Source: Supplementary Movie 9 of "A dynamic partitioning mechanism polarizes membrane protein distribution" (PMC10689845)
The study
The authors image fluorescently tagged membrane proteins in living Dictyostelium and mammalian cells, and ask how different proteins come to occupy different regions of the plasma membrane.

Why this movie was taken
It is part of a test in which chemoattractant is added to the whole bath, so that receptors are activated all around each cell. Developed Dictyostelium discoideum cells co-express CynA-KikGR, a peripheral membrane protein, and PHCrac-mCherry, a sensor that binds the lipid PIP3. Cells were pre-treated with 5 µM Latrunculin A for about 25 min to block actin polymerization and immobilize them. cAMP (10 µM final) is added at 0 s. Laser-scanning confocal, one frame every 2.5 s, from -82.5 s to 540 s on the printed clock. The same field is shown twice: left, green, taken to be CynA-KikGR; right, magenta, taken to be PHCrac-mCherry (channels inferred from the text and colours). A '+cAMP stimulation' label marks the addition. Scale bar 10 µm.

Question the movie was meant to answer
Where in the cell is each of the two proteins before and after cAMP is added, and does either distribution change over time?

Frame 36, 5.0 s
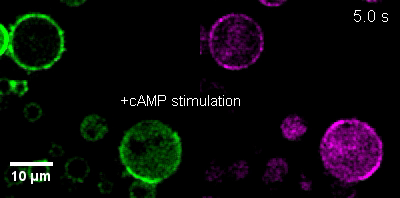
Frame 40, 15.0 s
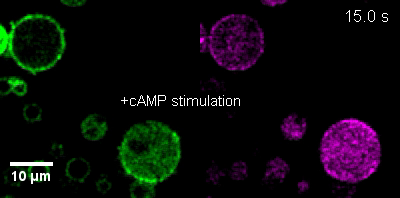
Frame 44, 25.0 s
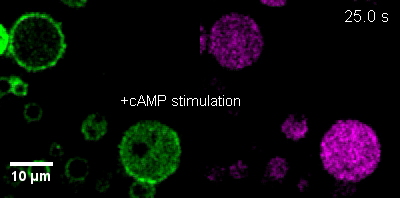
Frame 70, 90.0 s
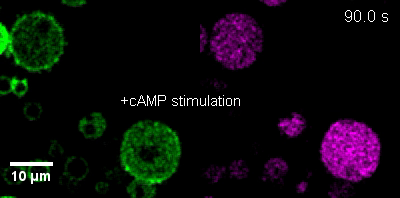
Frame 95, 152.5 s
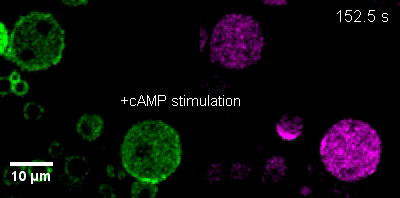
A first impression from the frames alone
CynA stays off the membrane for minutes after a PIP3 pulse that lasts about 20 s. Frames: after uniform cAMP, PHCrac rims both large cells by 5-10 s and is cytosolic again by 25 s. CynA stays largely cytosolic and starts to return only at about 165 s (lower cell) and 200-235 s (upper cell), with full recovery in the upper cell near 440 s. Before cAMP, CynA returned within about 5-7 s where a local PIP3 patch died. The same protein in the lower cell therefore recovers on a seconds or a minutes scale depending on whether the firing was local or global. Inference: the global response may deplete a whole-cell pool of binding lipid, or maintained receptor signalling may hold affinity down. After a local firing, CynA and its lipid could instead refill from neighbouring membrane.

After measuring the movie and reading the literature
Back protein returns minutes after a brief signal
In both large cells, a protein that marks resting membrane takes about 5 to 7 minutes to return after a bath-wide signal whose lipid pulse ends within 40 seconds, as the paper already plots; in one cell, small patches emptied late in the film refilled within about 10 to 22 seconds, but those emptied before the signal did not.

The part of this finding that would be new came out weaker than claimed. The reader says CynA returned in seconds where a local PIP3 patch died before cAMP. Tested against random sectors and times, 0 of 3 pre-cAMP patches in the lower cell refilled, the third being cut off by stimulation. At the -65 s patch one sector refilled partly and emptied again, and its centre hardly changed.

The global part is real in 2 of 2 large cells. The PIP3 sensor moves to the rim in 5-10 s and is back in the cytosol by 25-40 s. CynA leaves quickly in the lower cell (half-rise 12.5 s) but in the upper cell is still leaving a minute after PIP3 has gone (half-rise 50 s, peak 127 s). Cytosolic CynA half recovers at 235 and 315 s and is 90% recovered at about 325 and 420 s; the rim agrees. Drift, focus and bleaching are too small to explain it. PKBR1 and cAR1 show no comparable lasting shift.

It is also printed. The Fig. 3 legend says CynA adaptation took longer, and Fig. 3b and Supplementary Fig. 8a plot it. One of the four cells in Supplementary Fig. 8a recovers early, so minutes is not universal.

What the figures and passages I read do not give is how fast CynA refills a patch after a local firing. In the lower cell 6 of 10 detected patches lost CynA, and 4 of those 6 had refilled by 10-22 s after PIP3 died, all after 250 s (one is seen). Two of the four fell while the whole rim was rising; the other two came after recovery, one of them depending on threshold. Plateau patches gave 0 of 3 and the upper cell 0 of 2 with loss. So CynA can rebind quickly, but in one cell and only late. That fits a slow whole-cell condition limiting binding after the global pulse; it equally fits refill speed changing with cell state, and it does not establish a local-versus-global rule.

The cause is untested. CynA is cited as binding PI(3,4)P2 (PMC8855053), and cAMP lowers PTEN binding without PIP3 (PMC6203803), so lost lipid and continued receptor signalling are both open. Teep1, another back protein, returns in about 30 s, so the delay is not shared by all back proteins.

Useful test: image CynA with PI(3,4)P2 and Ras sensors, wash out cAMP at 30 s, and count local patches before, during and after recovery in many cells.

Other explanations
1) Sustained receptor/G-protein signalling lowers affinity until it adapts (0.25). For: cAMP lowers stable PTEN binding without PIP3 in pi3k1-5-null cells (PMC6203803); loss outlasts PHCrac. Against: full return without described washout, but cAMP breakdown by the cells was not measured. 2) PIP3 or Ras-GTP stays raised below detection (0.15). For: small lower-cell PH patches do persist at 142-182 s, and Ras was not imaged. Against: whole-rim PH/cytosol is 0.72-0.77 (upper) and 0.96-0.99 (lower) at 42-150 s, equal to the pre-cAMP values. 3) Refill speed depends on cell state or time, not on local versus global firing (0.3 as account of the contrast). For: 0 of 3 patches before cAMP, 0 of 3 in the plateau, 4 of 4 after 250 s. Against: few patches, one cell, threshold dependent. 4) Membrane movement, rotation or rising global trend mimics refill (0.2 for any one event): two of four refills fall during the global rise. 5) Bleaching, focus or saturation as cause of the global part: under 0.05. These overlap and do not sum to one.

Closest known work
Nearest: PMC10689845 (source; opened by passages): same protein, same global delay, plotted. Left as new: only local refill times after PIP3 patches in the same cell. PMC8855053 (opened by passages): Teep1 leaves in 5-10 s and returns in about 30 s after cAMP, and also translocates in Latrunculin A; different protein and faster return; no local comparison; cites Li et al. 2018 for CynA and PI(3,4)P2. PMC6203803 (opened by passages): PTEN is excluded by PIP3 and also lowered by cAMP without PIP3; different protein, data shown to 20 s. PMC7048775 (abstract in search only): PI(4,5)P2 stabilises PTEN binding. Li et al. 2018 and Swaney et al. 2015 on CynA were not found in the open index and were not read; they may hold CynA recovery times.

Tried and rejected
Raw rim maximum, replaced by excess over nearby cytosol because a cytosolic rise lifts the rim reading. The 235-300 degree raw-rim rise after the pulse, rejected as recovery because it follows the cytosol. A 4 SD patch detector, which found only one late patch and missed the visible -65 s one, replaced by 3 and 2.5 SD detection that finds it, with a null. At 2.5 SD two more patches pass for loss and/or refill (275-282 s passes both; 197-207 s refill only) and 512-520 s weakens to p 0.062, so counts depend on threshold. My earlier hand-picked statement of one clear event in one cell was replaced by the counted result. The PKBR1 rim measurement was discarded (fitted circle too small). Not run because impossible here: washout, lipid sensors, local uncaging, more cells.

